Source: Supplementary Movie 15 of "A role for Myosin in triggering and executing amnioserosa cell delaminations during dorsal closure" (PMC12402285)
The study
The authors film living Drosophila embryos during dorsal closure, when the lateral epidermal sheets move towards the dorsal midline over the amnioserosa, an extra-embryonic tissue. Some amnioserosa cells leave the tissue individually (delaminate) before closure ends. The authors examine Myosin, Rho and caspase activity in this process.

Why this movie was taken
It shows a caspase sensor without any Myosin perturbation (AS-GAL4, ECad:GFP/UAS-Apoliner). ECad:GFP (green) marks cell junctions. Apoliner, expressed in the amnioserosa, joins mRFP (red) to eGFP (green) through a caspase-cleavable link; when caspases cut it, eGFP moves from cytoplasm to nucleus. Junctions and sensor eGFP therefore share the green channel. Single panel, dorsal side imaged, confocal projection. Frames are 4 min apart; the printed clock runs from -40 to 140 min, with 0 min the time the two posterior spiracles first meet dorsally. No scale is given, and the anterior-posterior orientation is not stated.

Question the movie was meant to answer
Is there caspase activity in the amnioserosa during dorsal closure and, if so, where and when?

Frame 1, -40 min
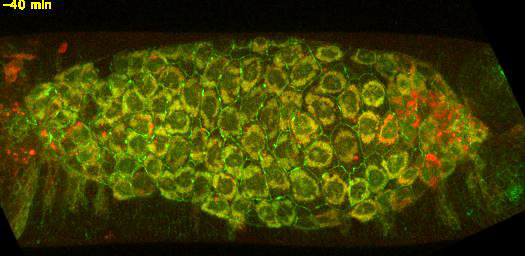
The amnioserosa is a single sheet of large, flat squamous cells that covers the dorsal gap between the two lateral epidermal sheets. Its cells normally shrink their apical surfaces through pulsed actomyosin contraction, helping to draw the epidermis together, while a minority, roughly a tenth in other work [PMC10775355], leave the sheet early and the rest are internalised and die around the end of closure. Caspases are known to contribute to this removal; the movie asks where and when they act with Myosin left unperturbed. ECad:GFP outlines the adherens junctions, and Apoliner reports caspase cleavage when its eGFP separates from mRFP and enters the nucleus.

At -40 min closure still has far to go: the amnioserosa is a broad, eye-shaped field tapering to a canthus at each end, with many cells still in place. In most cells eGFP and mRFP overlap in a ring around a dimmer nucleus, so the sensor is largely intact and caspase activity is low or undetectable. The exceptions are the ends: near one canthus mRFP-rich patches and puncta cluster without matching eGFP, and fewer, scattered mRFP puncta lie at and just beyond the other. These might mark cleaved sensor, or material in acidic compartments or phagocytes, where eGFP is quenched and mRFP persists. Without clearly eGFP-filled nuclei there, I would not yet call it caspase activation.

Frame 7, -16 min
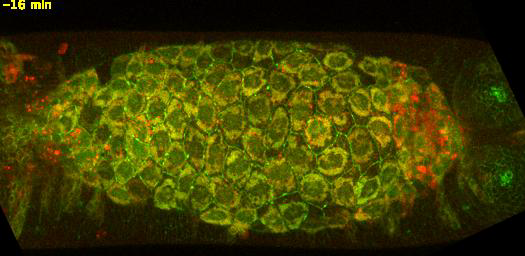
The posterior end of the amnioserosa is being gathered up while the middle barely narrows. Two ECad-rich epidermal structures beyond the mRFP-rich end converge on the midline; they are probably the posterior spiracles that define 0 min, which makes that end posterior. The tissue retreats from them, and its pointed canthus becomes blunt and more crowded.

The mRFP-rich patches persist and pack together, so at least part of their increasing prominence could be crowding rather than new cleavage. At their inner border, one amnioserosa cell, already relatively mRFP-rich at -40 min, progressively narrows to a thin crescent, and a neighbour narrows too. They are probably contracting, being squeezed or tilting as the end folds inward, perhaps ahead of internalisation, but neither is clearly seen to leave.

Most other cells keep overlapping eGFP and mRFP around their nuclei, with no clear nuclear eGFP accumulation. Widespread caspase activation therefore remains unsupported, and the posterior cluster is still ambiguous.

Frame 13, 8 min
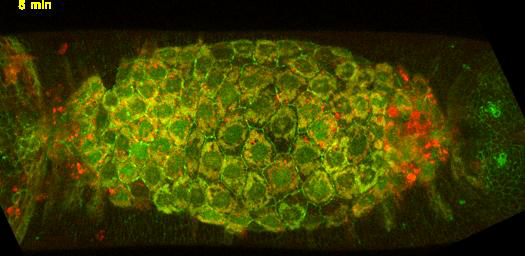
By 8 min the amnioserosa may be showing its first signs of caspase cleavage, mainly in its anterior third. Anterior nuclei look greener against their cytoplasm than at -16 min, while central nuclei shift only slightly. One anterior cell has stood out since about -12 min and persists, so it is unlikely to be flicker. Executioner caspases, cutting Apoliner and releasing eGFP into nuclei, would explain this. Most nuclei still hold less eGFP than their cytoplasm, however, so cleavage is probably partial, and crowding or changing depth in the projection could contribute.

In the centre, a small dark gap opens from about -4 min beside the nucleus of one large, dim cell and enlarges by 8 min, partly within that cell's ECad outline. The cell may be thinning or sinking there.

At the posterior canthus, the thin crescent cell can no longer be told from the mRFP-rich cluster after about -12 min; it may be internalised, or hidden by folding. Its neighbour shrinks but keeps a visible nucleus. Nuclei within the cluster remain hard to resolve, so it is still ambiguous.

The spiracle regions now abut across the midline, although their ECad-rich centres remain separate. The amnioserosa shortens from both ends while its middle does not narrow at all.

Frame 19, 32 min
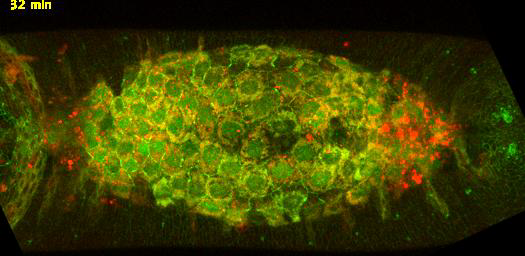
Caspase cleavage is probably becoming more widespread, though still partial and strongest anteriorly. By 32 min nuclei stand out as eGFP-rich against their cytoplasm in many cells of the anterior third, but only in some cells of the centre, where most have changed little since 8 min, and a few toward the mRFP-rich cluster. The early anterior cell stays bright and a close neighbour now joins it; neither leaves the sheet, so sensor cleavage does not mean immediate removal. Crowding may still exaggerate the contrast, since anterior cells are becoming smaller and more tightly packed.

Beside the posterior cluster, a large, dim cell with a clear nucleus at 8 min loses its outline from about 16 min, leaving a dark patch. The central gap also widens and darkens, although a nucleus remains visible in it. These cells could be sinking, stretching or delaminating, but without closing junctions I cannot say which.

The posterior end tapers again as the spiracle centres approach each other, and the anterior end pinches inward. The middle narrows only slightly, so closure is still led from the canthi. The mRFP patches look more punctate, consistent with degradative compartments, but their origin remains unproven.

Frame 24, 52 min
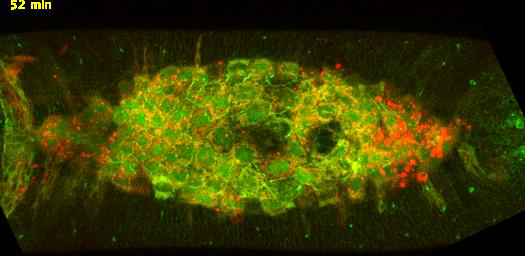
The amnioserosa is now being gathered inward from its flanks as well as its ends: its middle narrows clearly for the first time, and crowded cells lose their crisp outlines. At the anterior canthus the bright sheet retreats, leaving a dim, mRFP-punctate tail where cells with eGFP-rich nuclei lay at 32 min. They are probably being internalised beneath the closing epidermis. The tail resembles the posterior cluster, but mRFP-rich puncta also multiply through the middle of the sheet, where cells still hold together, so they need not mark removal. Degradation inside living cells, engulfment, or overlying tissue dimming eGFP more than mRFP could each contribute.

Both dark patches deepen. In the central one, a cell with a visible nucleus at 36 min fades from 40 min. The posterior patch becomes a sharply bounded void, and a neighbouring cell curves around it into a crescent. Local sinking, cell loss or a tear remain possible.

Several central nuclei remain eGFP-rich, most clearly in a cell bordering the central patch whose nucleus has brightened within mRFP-rich cytoplasm since 32 min, consistent with continuing caspase cleavage. Elsewhere crowding makes nuclei hard to read, and by 52 min the early anterior cell can no longer be followed confidently.

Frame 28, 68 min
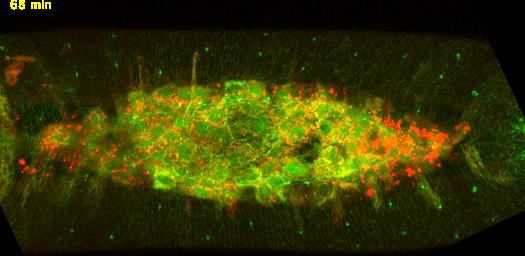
The flanks now drive closure: the amnioserosa loses roughly a fifth of its middle width in 16 min, the fastest narrowing so far, probably as lateral epidermis advances and amnioserosa cells contract or are squeezed inward.

This also changes the reading of the dark patches. The central one shrinks after 60 min, and by 68 min dim tissue with ECad-outlined cells occupies it. The posterior void stays sharply bounded until 64 min, then becomes smaller and irregular. An enlarging tear is now unlikely; neighbours may be covering gaps left by lost cells, or sunken cells may be returning to view. The crescent cell beside the void rounds up.

Just below that void, one cell's nucleus, already eGFP-rich at 52 min, becomes much more so from 60 min, as strongly as the early anterior cell did before. It is this interval's clearest candidate for continuing caspase cleavage. It remains in the sheet, so cleavage again does not mean prompt removal.

The anterior tail lengthens and its mRFP puncta become more prominent, strengthening its resemblance to the posterior cluster, though puncta keep multiplying across the sheet too and engulfment is still unproven.

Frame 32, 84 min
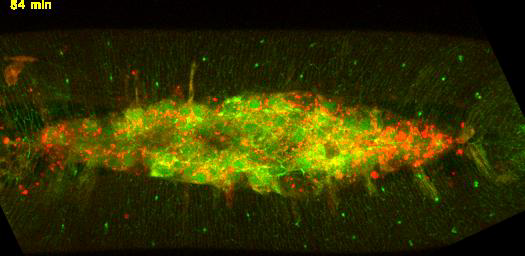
The epidermis is now meeting over the posterior amnioserosa. Two ECad-rich edges converge there in a V by 76 min, and by 84 min a fine ECad line runs along the midline over the mRFP-rich cluster. These are probably the leading edges zippering together, which would put much of the cluster beneath closed epidermis. Meanwhile the middle loses roughly another fifth of its width, somewhat more slowly than before.

Neighbours close over the posterior void by about 76 min, leaving only a small dim spot nearby, so a lasting tear is now very unlikely. The central cells behave differently: their ECad outlines are visible at 72 min, then dim again and become mRFP-punctate. A second dim area spreads inward from the anterior tail, suggesting that the surface there is sinking or its cells are being internalised.

Caspase cleavage probably continues in the sheet. Several flank cells keep eGFP-rich nuclei, and one on the margin holds such a nucleus within mRFP-rich cytoplasm throughout the interval. The bright nucleus beside the former void can no longer be followed confidently.

Discrete mRFP puncta still lie beyond the anterior end, as they have since the start, and a few now appear near the posterior end and flanks. They could be cell debris or material carried by phagocytic haemocytes, though no engulfment is visible.

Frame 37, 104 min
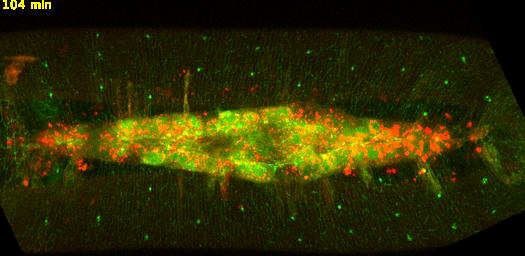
The epidermal flanks keep closing on the amnioserosa, but more slowly: it loses about a quarter of its middle width in 20 min. Cells that bulged from the flanks flatten into a smoother margin, probably because the advancing epidermis presses on or covers them. The posterior ECad midline line persists, and a similar line begins to form anteriorly from about 92 min, so the epidermal edges are probably zippering from both canthi.

The central and anterior dim areas persist, briefly run together around 92 min, and are joined by another more posteriorly. Bright cells remain on both sides. The dim strip could be a sinking trough, or the part of the sheet still exposed between the epidermal edges, flanked by cells already crowded beneath them; a projection cannot prove depth.

Many of these flank cells hold eGFP-rich nuclei, consistent with caspase cleavage in cells not yet removed, though crowding still limits this reading. At the anterior end, a dim neck now separates the mRFP-punctate tail from the sheet, suggesting continued internalisation there. More mRFP clumps lie outside the amnioserosa, especially near both ends, and shift between frames; they could be debris or haemocyte cargo, but engulfment is not visible.

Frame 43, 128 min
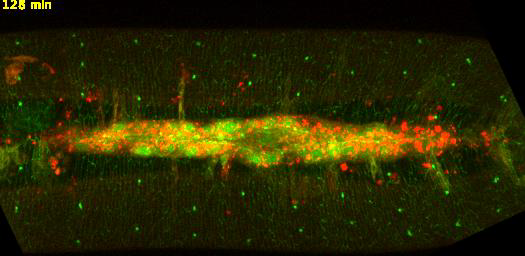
The amnioserosa is being compacted into a narrow rod: its middle loses about a third of its width in 24 min, a pace similar to before. Fine ECad-rich midline lines now run inward from both ends and stop at a lens-shaped dim area in the centre. The epidermal edges are therefore probably meeting over the tissue from both canthi, with the lens the last open region and the bright flank cells already covered. In an ECad:GFP embryo from the same study, without the sensor, the last exposed amnioserosa forms just such a lens at about this time. Apposed walls of a fold could look similar, but would not readily explain lines at both ends.

At least one anterior flank cell keeps an eGFP-rich centre throughout, and others persist around the lens, consistent with caspase cleavage before cells disintegrate. The posterior cluster loosens into rounded mRFP clumps, while the anterior tail fades from about 116 min and clumps remain beside it. Fragmentation with debris clearance is likely, possibly by haemocytes, but sinking would also dim the tail.

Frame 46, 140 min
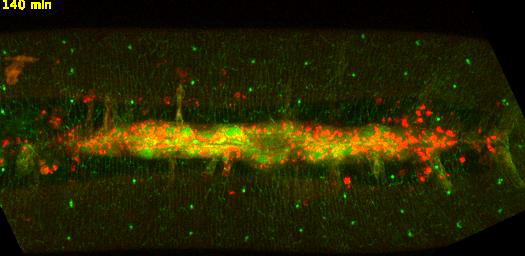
The amnioserosa is now mostly a compacted remnant, still narrowing while it disassembles: its middle loses nearly another fifth of its width in 12 min, close to the previous pace. Posteriorly, the mRFP-rich cluster loosens further, and rounded clumps spread to both sides of the midline. That sideways scatter is hard to explain by sinking alone and fits dying-cell fragments being carried off, probably by haemocytes, although no engulfment is visible.

The midline ECad line persists in the anterior half, while the central lens narrows and blurs without clearly closing. It is still best read as the last region to be covered by epidermis, but this view does not resolve whether the edges fuse over it by 140 min.

Beside the lens, one anterior flank cell stays strongly eGFP-rich throughout, while those on the opposite flank dim, perhaps through sinking or breakdown. Overall, the movie supports probable caspase cleavage from around 8 min, first in the anterior third and more widespread later, in cells that often remain in the sheet. Crowding and the shared ECad:GFP channel leave its exact extent uncertain, especially posteriorly.

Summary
Dorsal closure draws the epidermis together while the amnioserosa contracts, internalises and is dismantled. At -40 min the amnioserosa was a broad sheet of squamous cells whose eGFP and mRFP mostly overlapped around dimmer nuclei, consistent with largely intact Apoliner. Until about 32 min it shortened mainly from its canthi, with little narrowing at its middle, as the posterior spiracle regions converged. Nuclei began to look eGFP-rich around 8 min, chiefly anteriorly, and more did by 32 min. The flanks then drove closure: the middle fell to about two-thirds of its starting width by 68 min and to just over a fifth by 140 min. Dim patches opened within the sheet; the posterior void was covered by about 76 min. ECad-rich epidermal edges converged over the posterior end from about 76 min, and by 116-128 min midline lines ran from both ends to a dim central lens, probably the last open region. From 104 to 140 min the tissue compacted into a rod, and mRFP-rich clumps spread beyond it, probably as cell fragments or phagocyte cargo. Final fusion over the lens was not resolved.

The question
The movie answers it partly. Caspase activity is probable in the amnioserosa during closure. At -40 min most nuclei are dim. Nuclear eGFP, relative to mRFP and to the cytoplasm, then rises gradually, first in the anterior third (clear by 8 min, stronger by 32 min) and later in central and posterior cells (by 52-68 min). Single cells keep strongly eGFP-rich nuclei for tens of minutes while still in the sheet, so cleavage need not bring prompt removal. Exact onset and extent remain uncertain: crowding, projection and the shared ECad:GFP channel affect the nuclear contrast, and no non-cleavable sensor control is shown. The mRFP-rich posterior cluster, present from -40 min, cannot be scored here; in another embryo of this study, the caspase sensor GC3Ai labels cells at the posterior canthus from its first frame, then individual cells in the anterior part. GC3Ai-bright cells are sparser than eGFP-rich nuclei here, so some Apoliner signal may reflect weak activity. Only this Myosin-unperturbed condition is shown, so any link to Myosin is untested.

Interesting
First, the posterior canthus is heavily mRFP-rich from the start, while the anterior end begins with only scattered puncta and forms an mRFP-rich tail later. Puncta also multiply across the intact sheet from about 44 min, and clumps scatter by 140 min. Posterior removal may begin earlier, with fragments degraded or carried by haemocytes, but puncta alone do not prove removal. I am moderately sure of the order, less of the cause. Imaging lysosomal and haemocyte markers, with p35 expression to block executioner caspases, would test it.

Second, the sharply bounded posterior void, clear until 64 min and still visible at 68 min, was covered within minutes while a neighbour had curved around it. Neighbours may repair a gap, or a sunken cell may have resurfaced. I am sure of the disappearance, unsure of the mechanism. Optical cross-sections with a membrane marker would distinguish these.

Third, spaced GFP-bright spots accumulate in the flanking epidermis, few at 8 min and abundant by 104 min. Similar spots appear in the study's ECad:GFP embryo without the sensor and, in another colour, in its ECad:mT embryo, so they are probably ECad-rich apices rather than autofluorescence, perhaps of developing sensory organs. I am fairly confident of the ECad, less of the cell type; a sensory-organ marker would test it.

